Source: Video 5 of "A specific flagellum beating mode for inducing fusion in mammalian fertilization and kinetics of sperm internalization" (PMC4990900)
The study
The authors pair one capacitated, acrosome-reacted mouse sperm (from Acr-EGFP males, chosen for lack of EGFP signal) with one wild-type, zona-free metaphase II oocyte, and film the pair by confocal microscopy. Pairs are sorted into groups by how the flagellum moves.

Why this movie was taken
It is the front view, in a microfluidic chip, of a pair from one of these groups. The oocyte sits in an eggcup and the sperm reaches it from a channel underneath through an opening about 30 µm wide. Left: bright field. Right: fluorescence with 405 nm excitation (blue, labelled DNA, Hoechst). The oocyte was preloaded with Hoechst 33342; the dye can pass into the sperm head and stain its DNA if the two membranes fuse, though slight leakage can also give weak staining. The printed clock runs from 0'40" to 9'00" over 26 frames, so about 20 s apart if evenly spaced; it probably counts from first contact (stated only for a companion movie). Scale bar 25 µm.

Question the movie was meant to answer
How do the sperm head and flagellum behave on the egg surface over time, and does Hoechst signal appear in the sperm head?

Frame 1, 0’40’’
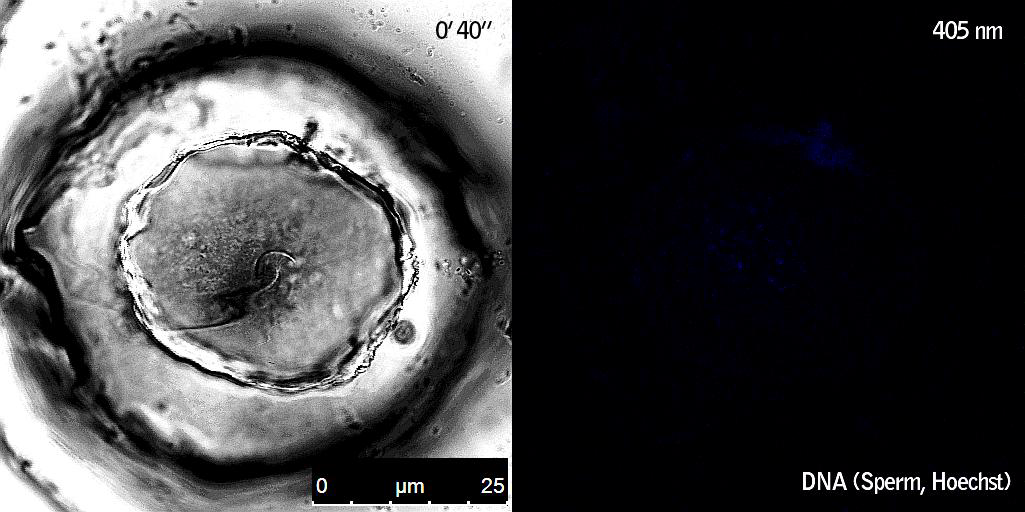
The last step before fertilization is being filmed: one acrosome-reacted sperm meeting the bare plasma membrane of a metaphase II oocyte. With the zona removed, nothing stands between the two membranes. From other work, the acrosome reaction exposes IZUMO1 on the sperm head, where it binds JUNO on the egg; egg CD9 is also needed for efficient fusion, which normally starts near the head's equatorial region. The flagellum, driven by dynein sliding its microtubules, moves the head against the egg and may influence whether adhesion progresses to fusion. The experiment asks how that movement plays out, using Hoechst as a reporter: cytoplasmic continuity would let the egg's dye reach and stain the sperm DNA.

At 0'40", the sperm is already at the egg surface exposed through the opening. Its hooked outline, probably the head seen nearly flat, lies near the middle of this area, and part of the flagellum runs back toward the rim; the rest is probably out of focus. A single frame cannot show how it beats or whether the head is firmly bound. The Hoechst channel has only faint speckle over the egg and a diffuse patch at the rim, away from the head. With no head-shaped signal, there is no evidence of dye transfer yet.

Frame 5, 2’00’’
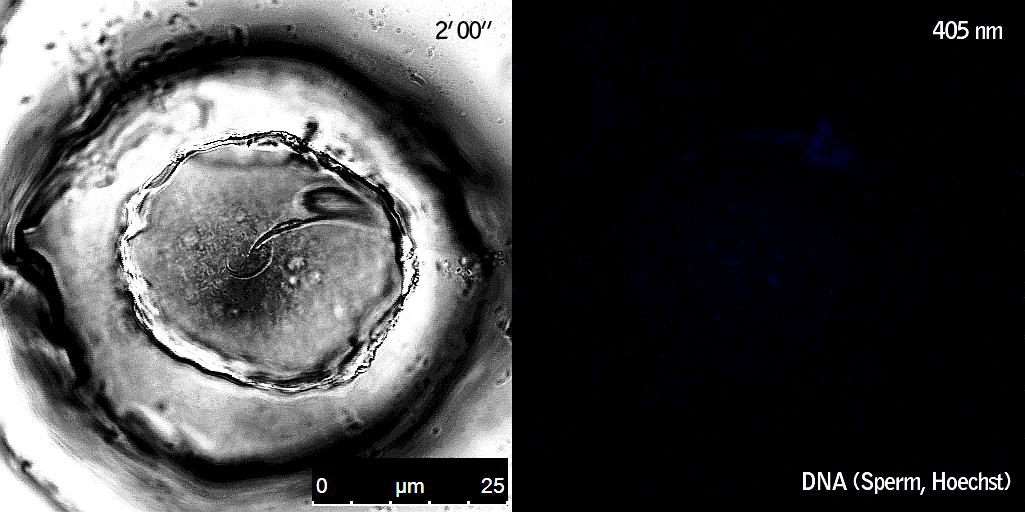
The sperm is holding on by its head while its flagellum keeps working, which suggests attachment at a flexible contact rather than a rigid one. The head stays within about 4 µm of its starting place, yet it turns on the egg: it appears edge-on at 1'00", then flat again from 1'20" with its curved edge facing nearly the opposite way. From 0'40" to 1'40" the flagellum swings roughly half a turn around it, in the same direction at each step. By 2'00" this swing has paused: the head and neck hold their angle while the flagellum beyond them folds into a deep loop near the rim. Dynein-driven bending is therefore still strong enough to twist the head about its contact, probably through adhesion by IZUMO1 and JUNO. Mouse sperm beat several times per second (about 7 Hz when tethered, PMC8159377), so frames 20 s apart cannot give the beat pattern or prove steady rotation.

The Hoechst channel shows no head-shaped signal, so fusion is not evident, though dye transfer could lag behind membrane merging.

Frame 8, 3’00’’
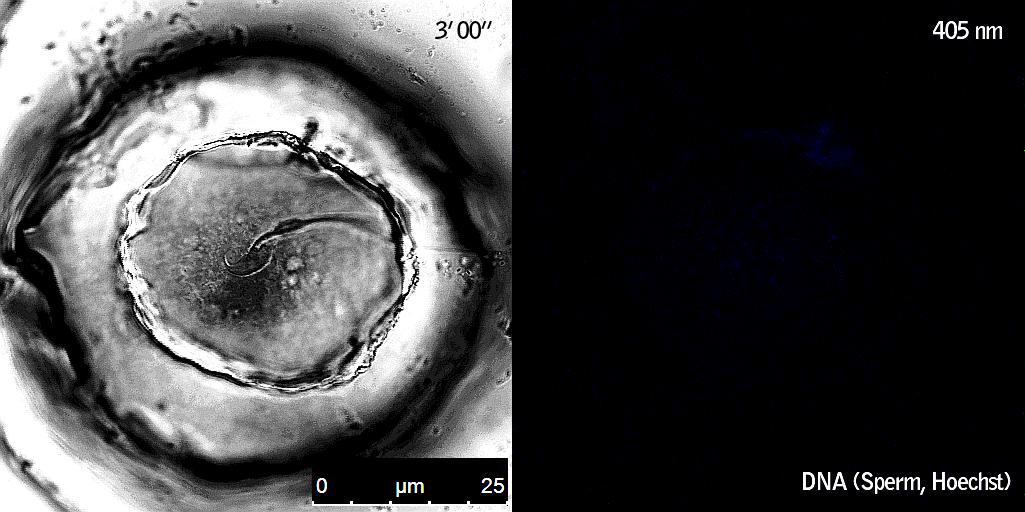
The attached sperm is now rocking its head on the egg rather than continuing to turn it. The flagellum lies nearly straight out from the head at 2'20", swings up and arches against the rim at 2'40", then falls back to an intermediate angle at 3'00". The head tilts with it each way but stays flat and in place. The same-direction swing seen up to 1'40" has therefore not continued, so it should not be read as ongoing rotation.

Dynein is clearly still bending the flagellum, and the neck passes that torque to a head whose contact yields a little without slipping. Adhesion may have strengthened, or the rim may limit the sweep, since much of a mouse flagellum, roughly 120 µm long, must lie beyond the opening. Sparse sampling of a fast beat could also give this pattern.

Hoechst still shows no head-shaped signal, so lasting attachment has not yet led to detectable dye transfer.

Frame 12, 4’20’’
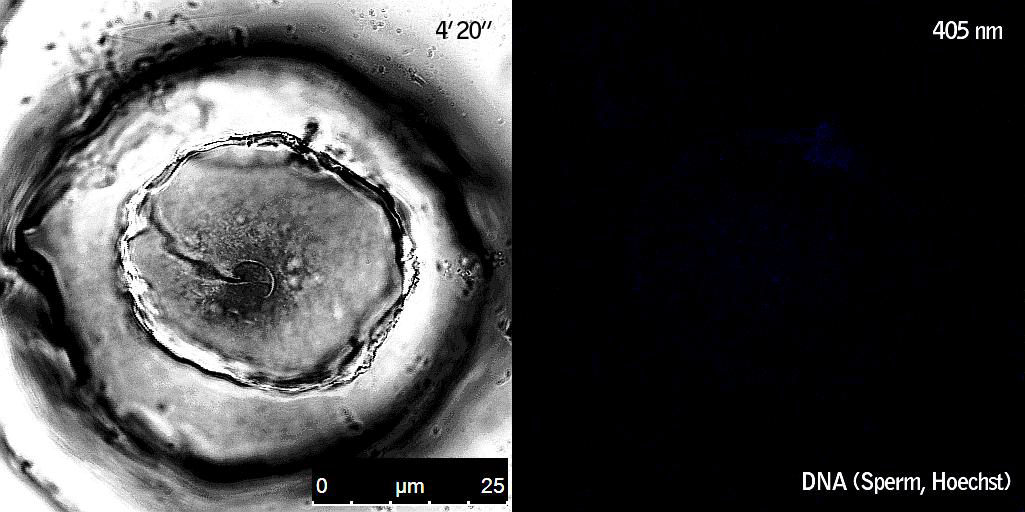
The sperm swings back across the opening, reversing its first sweep, so the rocking was only an interlude and the contact had not become fixed. Between 3'00" and 3'20" the flagellum crosses to the side it came from and the head's curved edge swings round with it, by about 100°. If the shortest path was taken, this is opposite to the turn made between 0'40" and 1'40". The head then creeps another 30° or so the same way until 4'20", as the flagellum settles lower on that side, while the head stays within about 3 µm. Adhesion therefore holds the head in place but still lets it pivot, perhaps because IZUMO1–JUNO bonds break and re-form, or because the egg membrane yields.

Dynein remains active: the proximal flagellum bends sharply at 3'40" and 4'00", and the zigzags at 3'20" and 4'20" are probably fast beats distorted by line scanning rather than true kinks. A flagellum that sweeps one way and then the other, roughly in the plane of the membrane, points to whip-like lateral swings rather than steady rotation, though turns between frames could be hidden.

The Hoechst channel still has no head-shaped signal that stands out, so neither attachment nor vigorous beating has yet led to detectable dye transfer.

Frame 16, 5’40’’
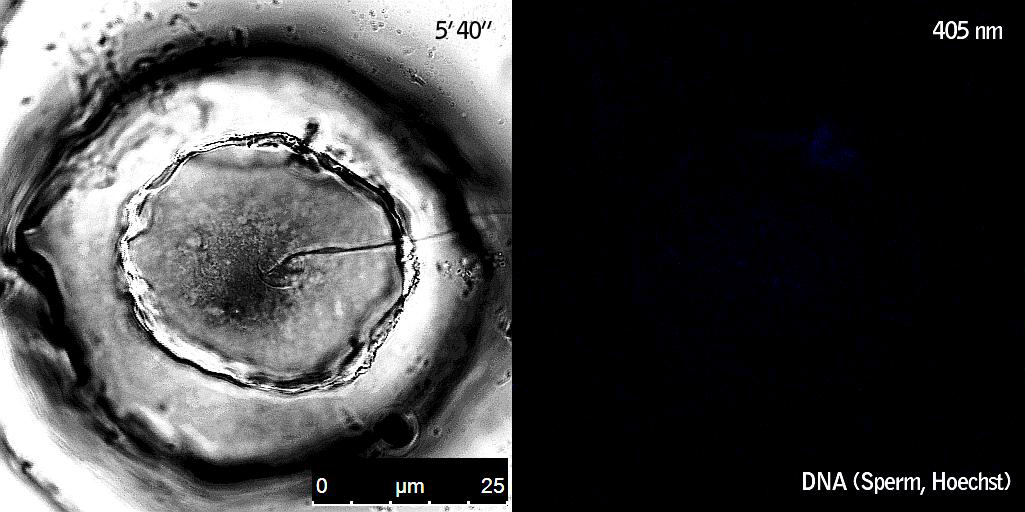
The attached sperm makes another large turn, then briefly settles. Its flagellum points to one side at 4'20" and 4'40", but by 5'00" it arches against the rim on the other side, and the head has turned by roughly 120°. The head also moves about 4 µm, the largest displacement since the first minute, and then stays at the new place. Adhesion survives, but its contact has either slid, re-formed, or been dragged with the egg membrane, so it is not a perfectly fixed pivot.

The direction of the turn between 4'40" and 5'00" is unknown, but the shortest path is opposite to the preceding turn. This weakens the case for steady one-way rotation and favours swings that reverse, although the sampling remains too sparse to decide. From 5'20" to 5'40" the head barely turns while the flagellum shifts and bends near the neck, so the flexible neck probably absorbs some of dynein's bending. The flagellum's straighter shape does not show that beating has weakened.

No head-shaped Hoechst signal stands out in single frames. The egg's own speckle is fading, probably by bleaching, and against it the spot where the head has arrived rises from about 1.2 to 1.7 times the surrounding egg signal, while the spot it left falls. A trace of dye may therefore travel with the head, more likely by slight leakage than fusion, since the flagellum keeps working.

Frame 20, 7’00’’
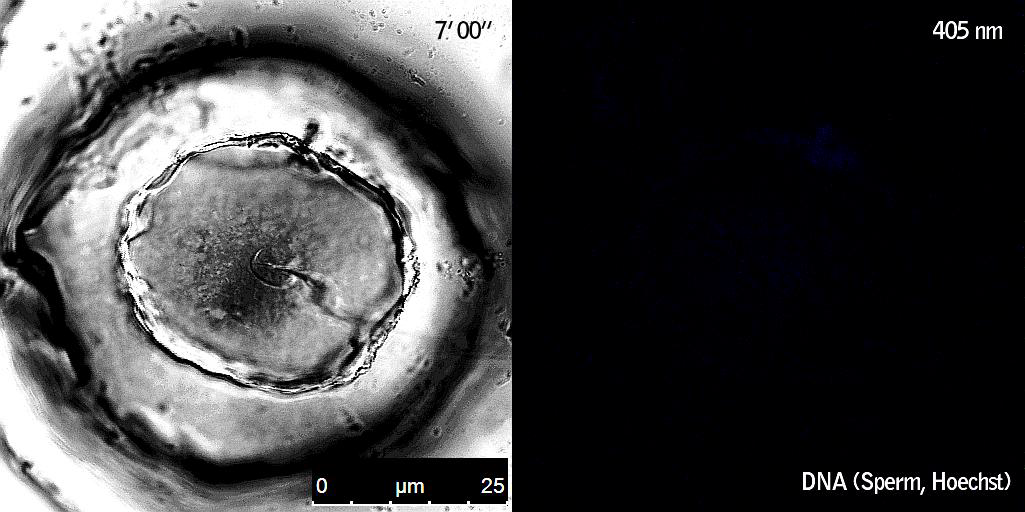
The sperm is back to rocking on a held head, with its flagellum still active. From 5'40" to 6'20" the flagellum swings back and forth through a modest angle. It then shifts to a lower path by 6'40" and stays near it at 7'00", and the head turns with it by about 50° from 6'20" to 7'00" while its centre moves less than 1 µm. The head's outline looks narrower at 6'40" and is broad again at 7'00", so it probably tilts or rolls briefly on the egg membrane without letting go.

Weaker beating is unlikely to explain the lack of a large turn: the sharp zigzag at 6'40" and the smaller kink at 7'00" are probably fast bends distorted by scanning, showing that dynein is still working. More IZUMO1–JUNO bonds might be resisting rotation, but an earlier rocking phase gave way to turning, so the rim or sparse sampling could explain this one too.

In Hoechst, the egg's speckle has faded by about 40% since the start, but the signal over the head has not, leaving it about twice the surrounding egg signal. This excess is too faint to outline a head in any single frame and is not brightening in absolute terms. It fits slight dye leakage better than the influx expected after fusion, so more than six minutes of attachment on film have brought no clear dye transfer.

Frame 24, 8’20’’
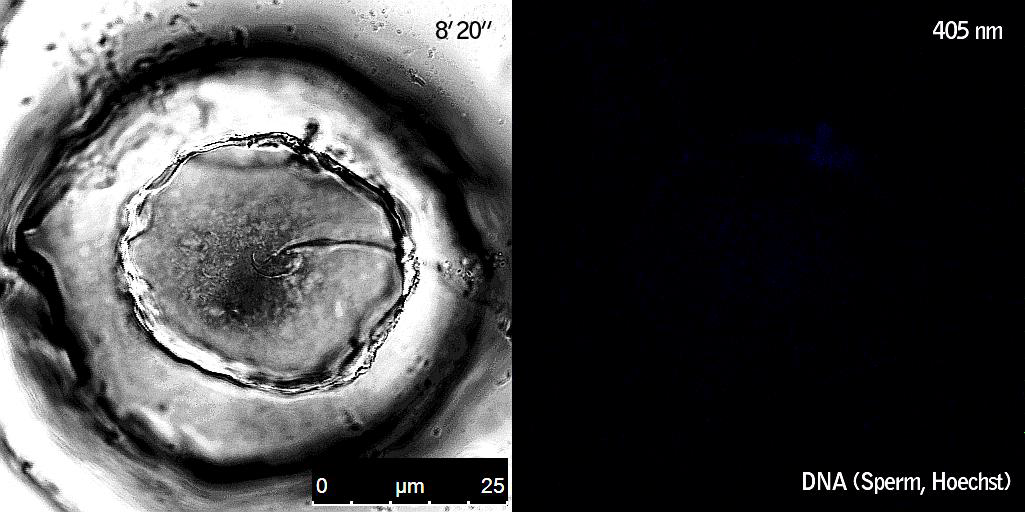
The sperm is still pivoting on its held head: after staying on its lower path, it turns back by about 60°. The flagellum is nearly straight at 7'20", bends sharply close to the head at 7'40", then arches toward the opposite side by 8'00", and the head's curved edge follows while its centre stays within about a micrometre. The contact therefore still yields to torque, which weakens the idea that accumulating IZUMO1–JUNO bonds had locked the head. The image labelled 8'20" is an exact copy of the one at 6'20", so it says nothing about whether this turn lasted.

Dynein is still bending the flagellum strongly, as the near-neck bend at 7'40" and the kink near the rim at 8'00" suggest. At 7'20" the flagellum can be followed past the rim, supporting my earlier inference that its distal part lies outside the opening, where the rim could limit its sweep.

Hoechst over the head remains a faint excess, nearly twice the surrounding egg signal and not brightening up to 8'00". Adhesion and vigorous motility persist without clear dye transfer, though a recent or small fusion pore could be missed.

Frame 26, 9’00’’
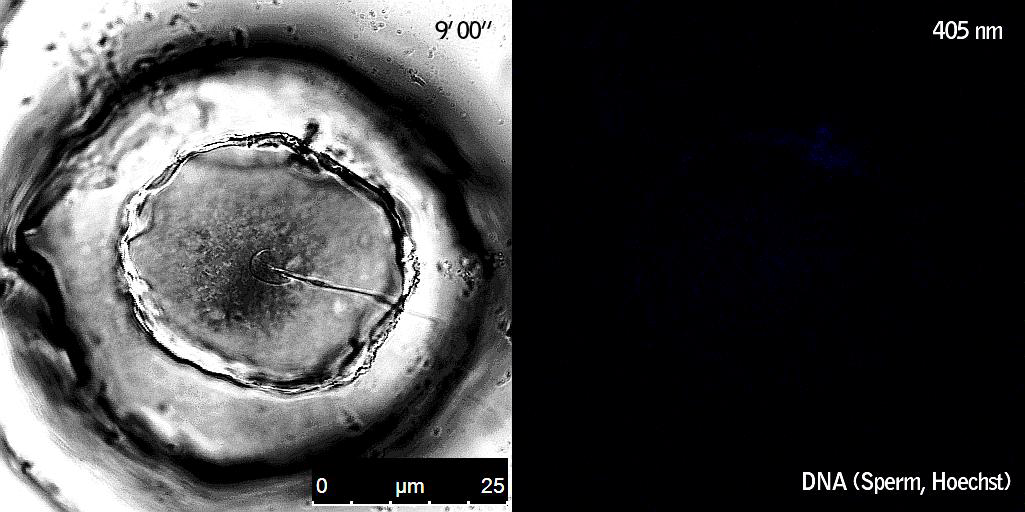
The sperm's behaviour at the end is not actually shown: the images labelled 8'40" and 9'00" are exact copies of those at 6'40" and 7'20", in the Hoechst channel too. The sharp fold, the narrowed head, the apparent return turn and the straight final flagellum are therefore the earlier events again, and cannot show that beating, pivoting or adhesion continued. The last independent view is at 8'00", when the head was still held and the flagellum still arched and kinked.

The independent record is thus 7 min 20 s of contact, in which the head kept pivoting and the Hoechst channel showed only a faint excess over it. In other work on zona-free mouse eggs, vigorous oscillation stops less than a minute from fusion (PMC12894720), so motility up to 8'00" fits an adherent, unfused sperm. That study also links fusion to push-up-like pressing of the head against the egg, and failure to erratic beating that turns the head tangentially to the membrane. The large in-plane turns seen here resemble the second pattern, though a front view cannot show pressing into the egg. Durable adhesion and vigorous beating were not sufficient for clear fusion here, but one pair cannot show whether the beat pattern hindered it or whether fusion came later.

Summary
One acrosome-reacted sperm stays attached by its head to the bare egg membrane while dynein keeps bending its flagellum. From other work, IZUMO1 on the head and JUNO on the egg probably provide this adhesion, and fusion would need further steps, including egg CD9. The head stays within about 4–5 µm throughout, but the contact lets it pivot. From 0'40" to 1'40" the flagellum swings roughly half a turn and the head turns with it. The sperm rocks from 2'20" to 3'00", swings back across the opening by 3'20" (about 100°), and makes another large reorientation, of about 120°, between 4'40" and 5'00", when the head also shifts about 4 µm. Afterwards it turns less: modest swings to 6'20", about 50° one way by 7'00" and about 60° back by 8'00". The head sometimes narrows, as if tilting or rolling (1'00", 6'40"). Sharp near-neck bends, as late as 7'40", show that the flagellum remains active. The images at 8'20", 8'40" and 9'00" exactly repeat 6'20", 6'40" and 7'20", so the independent record ends at 8'00". Attachment and motility therefore coexist for 7 min 20 s without clear fusion.

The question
The movie answers this partly. The head remains attached but pivots, while the flagellum keeps changing position and shape; 0'40", 3'00", 5'40", 7'00" and 8'00" show this well, with the largest turns at 0'40"–1'40", 3'00"–3'20" and 4'40"–5'00". Successive large turns reverse if the shortest path was taken, and they lie in the plane of the membrane, matching the authors' caption of whip-like tangential oscillation in a pair that cannot fertilize. Frames 20 s apart cannot establish beat frequency, waveform or whether rotation was continuous, and a front view cannot show the head pressing into the egg.

No head-shaped Hoechst signal stands out in any frame to 8'00". The egg's speckle fades by about 40%, probably by bleaching, but the signal over the head does not; after the head moves at 5'00" the excess appears at its new place, reaching about twice the surrounding egg signal. This is probably slight leakage. In a companion movie of a fertilizing pair, the head is over five times brighter than the egg around it by 6'32" and still brightening, though settings may differ. Weak transfer, or fusion after 8'00", cannot be excluded.

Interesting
First, the sperm's reorientations become smaller after 5'00", with the flagellum staying on one side of the opening. Adhesion bonds may accumulate, or the rim may trap the distal flagellum. I am fairly sure of the pattern to 8'00", unsure of the cause. High-speed imaging in wider openings, with antibody-reduced JUNO, could separate these.

Second, the head pivots without detaching, suggesting bonds that turn over or an egg membrane that yields. The pivoting is clear; the mechanism is a guess. In other mouse work, erratic beating that turns the head tangentially accompanies failure to fuse, while push-up-like pressing precedes fusion (PMC12894720). Optical-trap torque measurements, with and without perturbing egg cortical actin, could test the contact's mechanics.

Third, the head sometimes narrows as if rolling, which could bring the equatorial region, where fusion normally begins, into or out of contact with the egg. I have moderate confidence in rolling, because defocus could also thin the outline, and low confidence in any effect on fusion. Fast three-dimensional imaging of labelled IZUMO1 across many pairs, with Hoechst transfer as the outcome, could test whether head orientation predicts fusion.

